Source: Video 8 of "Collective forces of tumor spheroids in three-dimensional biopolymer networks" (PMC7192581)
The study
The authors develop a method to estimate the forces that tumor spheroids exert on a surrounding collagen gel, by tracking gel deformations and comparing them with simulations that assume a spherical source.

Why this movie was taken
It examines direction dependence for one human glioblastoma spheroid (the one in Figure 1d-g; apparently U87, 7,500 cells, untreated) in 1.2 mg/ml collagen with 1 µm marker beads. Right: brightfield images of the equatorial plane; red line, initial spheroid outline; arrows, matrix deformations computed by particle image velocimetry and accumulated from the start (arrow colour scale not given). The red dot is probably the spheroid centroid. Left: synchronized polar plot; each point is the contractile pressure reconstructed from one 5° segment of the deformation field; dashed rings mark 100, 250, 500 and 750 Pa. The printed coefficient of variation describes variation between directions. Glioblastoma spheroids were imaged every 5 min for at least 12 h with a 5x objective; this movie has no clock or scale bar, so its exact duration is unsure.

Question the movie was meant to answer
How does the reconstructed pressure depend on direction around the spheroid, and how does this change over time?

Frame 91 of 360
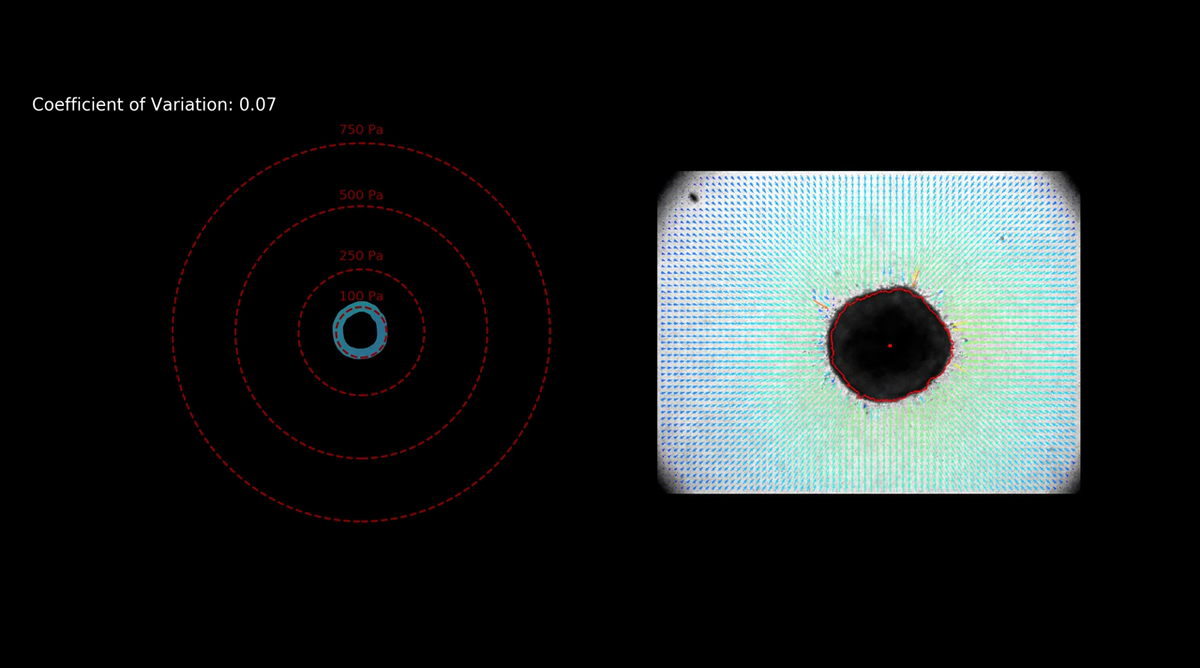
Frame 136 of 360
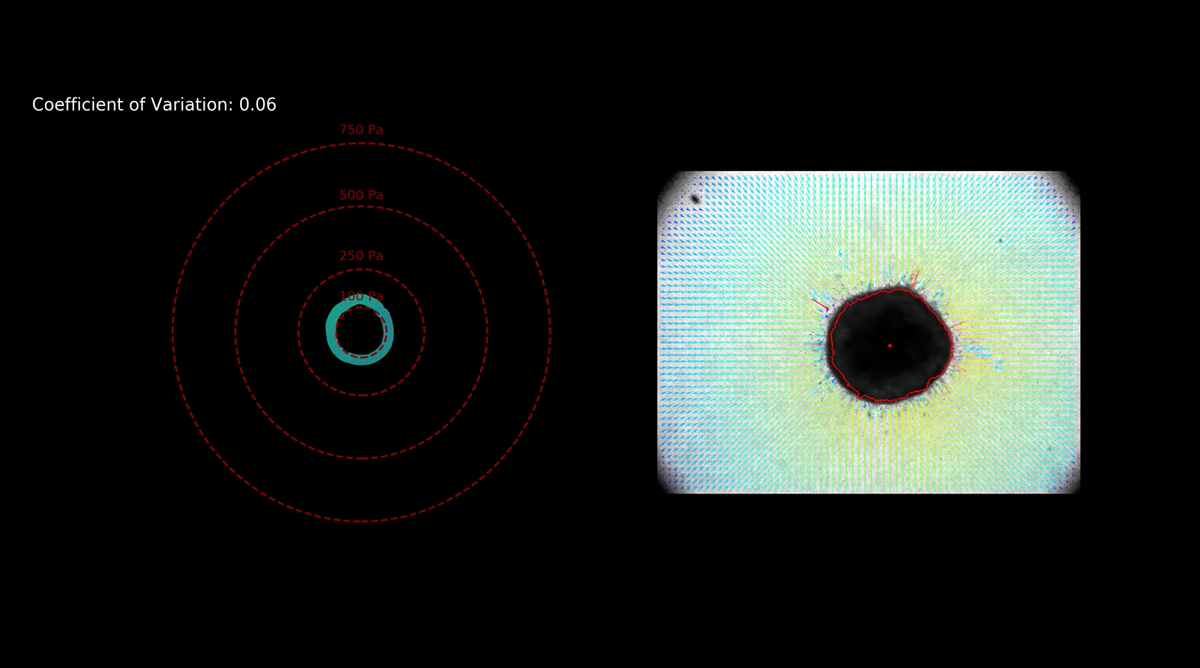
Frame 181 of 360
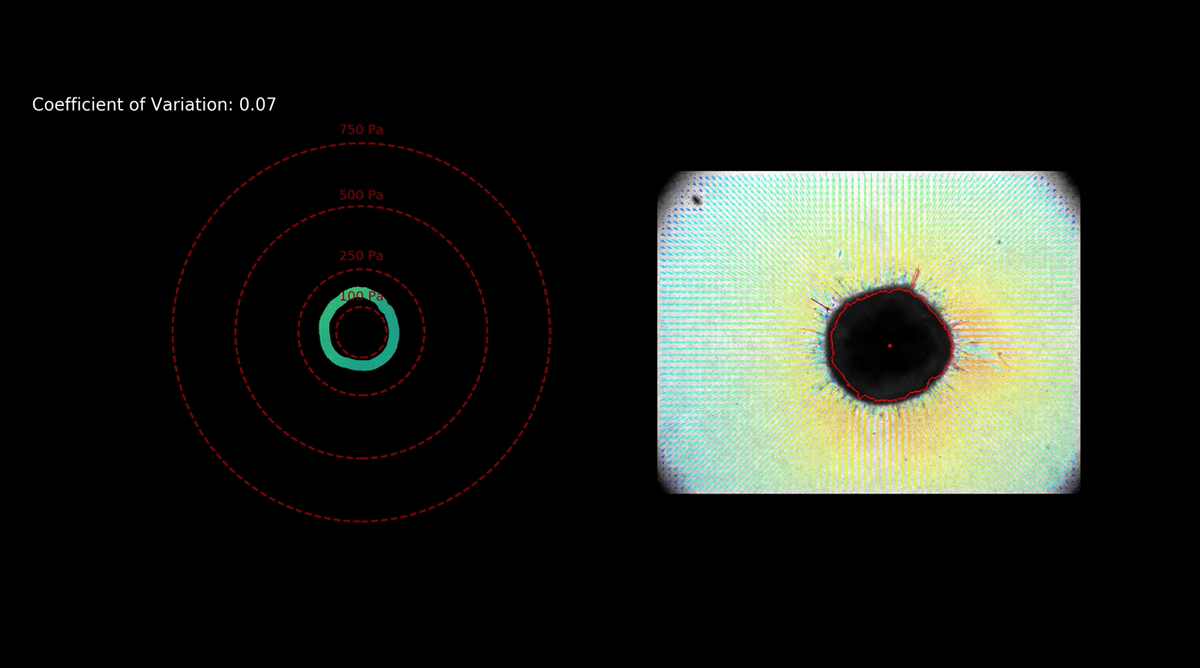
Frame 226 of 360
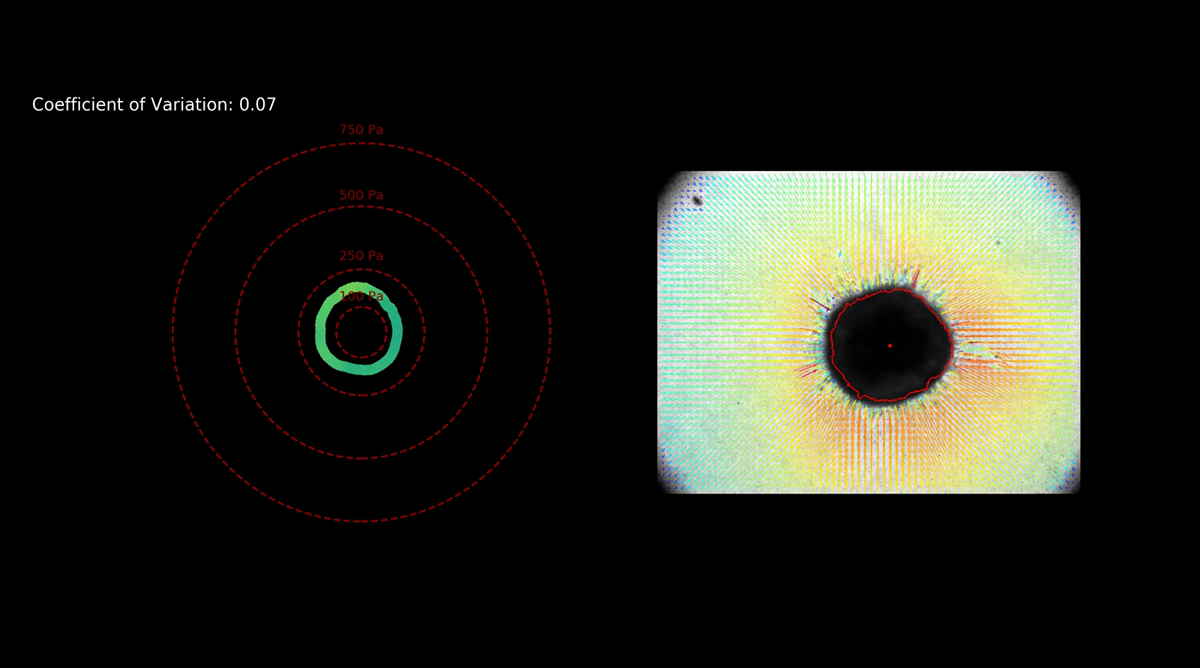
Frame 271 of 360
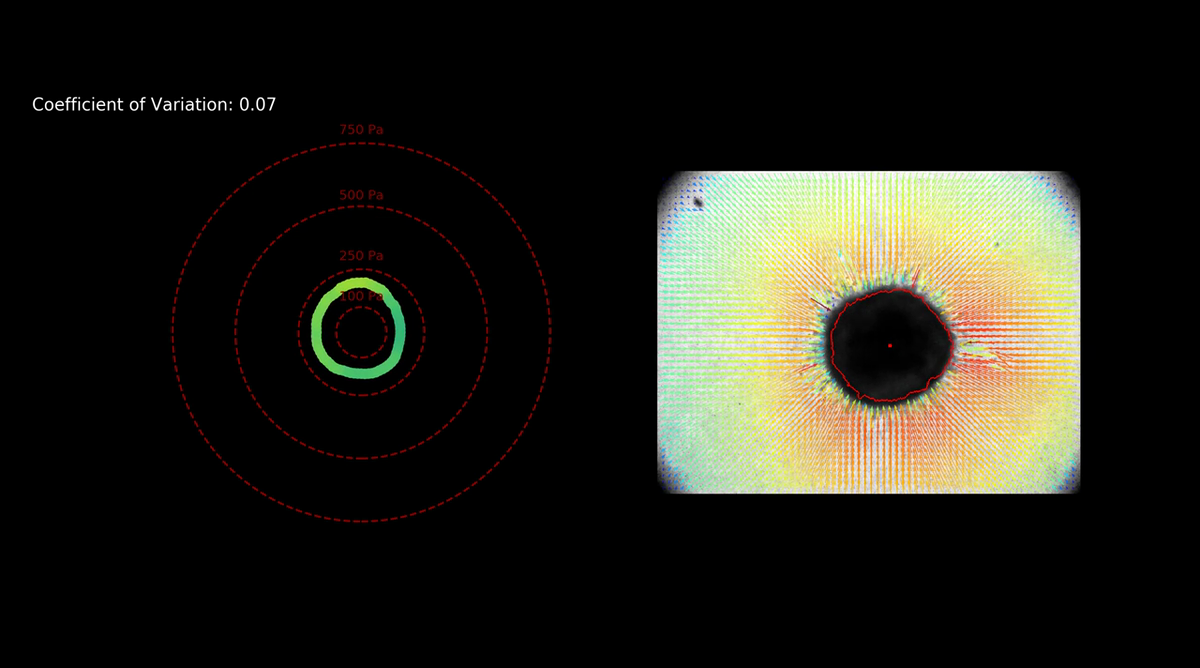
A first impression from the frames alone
Plotted pressure bias lies opposite the strongest gel displacement, but matches it after an axis swap. Seen: from about frame 91, and clearly from 136 to 358, the sector pressures are highest at the top and left of the plot and lowest at the right. Collagen displacement is largest to the right of and below the spheroid and smallest to the left. Pressure is reconstructed from displacement, so the two should agree. Swapping the plot's horizontal and vertical axes maps top to right and left to below, which matches the image. Inference: plot and image probably have different orientations, for example from row/column order. The alternative is a real effect of distance fitting, where a shorter-range displacement profile is converted to higher pressure. The coefficient of variation does not depend on orientation, so only the assignment of direction is affected.

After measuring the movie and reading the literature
Pressure plot is flipped relative to the image
In this one movie the circular plot of tumor pulling pressure has its horizontal and vertical axes swapped relative to the picture beside it, so directions cannot be carried from one to the other, although the paper's measure of overall variation is unaffected.

A glioblastoma spheroid pulls collagen inward, and the movie pairs the deformed gel with a polar plot of the pressure reconstructed in each direction. Sectors with larger displacement at every distance should get higher pressure. In this display they do not: the plot peaks toward the upper left (130-141°), while the gel moves most at right and below (-40 to -55°). The published stills show the same right-and-below excess.

I could not rerun the authors' code or raw field. Instead I converted arrow colours to displacement and applied a pressure look-up read from Fig. 3b. In 54 of 54 sampled frames the plot fits best when horizontal and vertical are exchanged (median r 0.95, against 0.52 for a half turn and -0.82 as shown). With the main lobe removed, the exchange still wins in 54 of 54, median 0.89. These frames come from one spheroid and are not independent. My absolute pressures are about a third too high, and some single frames do not exceed the best scrambled profile, 0.947; the strength lies in the consistency and in the control. Video 9, the companion breast spheroid movie, matches unswapped in 18 of 18 frames. Video 10 is too faint to judge. So the exchange is shown for Video 8 alone, and it is absent in the one other movie that could be tested. A row/column slip while making the figure is the likely cause, untested. The distance-fitting alternative is not supported, because upper-left sectors return less, not more, pressure from their own displacements.

A side result concerns the displacement excess itself. The paper removes stage drift by subtracting the mean displacement, and this spheroid sits off the frame centre. In Video 9 this account failed: the lobe pointed nearly opposite to the prediction in 3 of 3 frames. In Video 8 it predicted the lobe's size within about 4% in 4 of 4 frames, and the lobe hardly changed with distance. An independent test of arrow tilt, calibrated on synthetic arrows, gave the right sign and rough size but a direction about 20-25° off, with uneven sectors. I therefore hold it as more likely than not for this spheroid, and make no claim about others.

The source uses only the coefficient of variation, which does not depend on orientation, so its conclusion stands. No mention of the mismatch was found in the passages and figures read, in the correction or in the papers searched. This is a display error of modest interest: directions in Video 8's plot should not be matched to features of the gel without exchanging the axes.

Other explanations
1. Real effect of distance fitting (less displacement, higher pressure): needs sectors at upper left to return more pressure from their own displacements. A look-up from the paper's Fig. 3b gives the opposite (same-orientation r negative in 54 of 54 frames, -0.89 to -0.50). My look-up is approximate. About 2%.
2. 180° rotation, or pressure computed from a field with a different drift offset, reversing the main lobe only: r 0.31-0.62, and loses in 54 of 54 frames with and without the lobe. About 2%.
3. Vertical flip from y-down rows: r -0.26 to 0.02 in the four look-up frames where the same-axis flip and its 180° partner were tested. Under 1%.
4. Digitising or colour artefact: red saturates late and absolute pressure is 35% high, but the match holds in early frames, the CoV agrees, and Video 9 passes as a control. About 1%.
5. For the side result, true asymmetry of contraction or gel as the source of the displacement lobe: about 40%; the off-axis arrow tilt and the Video 9 failure favour keeping it open.

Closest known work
Nearest is the source itself, PMC7192581 (opened): same data, angular method and mean-drift subtraction; it does not report the orientation mismatch. Left as new: only the axis mismatch in Video 8, and a possible off-centre offset in this spheroid. PMC7266637 (its correction, opened): bead type and volumes only. PMC11078555 (opened, keyword passages): compared the direction of collagen displacement with local cell spreading and found no consistent correlation. PMC10585335 (opened, keyword passages): also drift-corrects before accumulating displacement; no off-centre bias in those passages. PMC11082129 and PMC12914736 (traction-force guide and review): found, not opened. Four searches cannot exclude a note in a code repository or a closed paper.

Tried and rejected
Generalising the drift-offset reading: Video 9 went against it. Video 3 as raw source: a different spheroid by shape. Video 10 as a control: colours near the bottom of the scale and the best orientation changes with threshold (flip at 0°, then reflection near 275-285°), identity only 0.33-0.72. Spheroid centroid and dust speck as drift references: not decisive. First ring-centre estimate inflated the CoV, then refitted. Late frames of Video 9 not used because colours saturate.

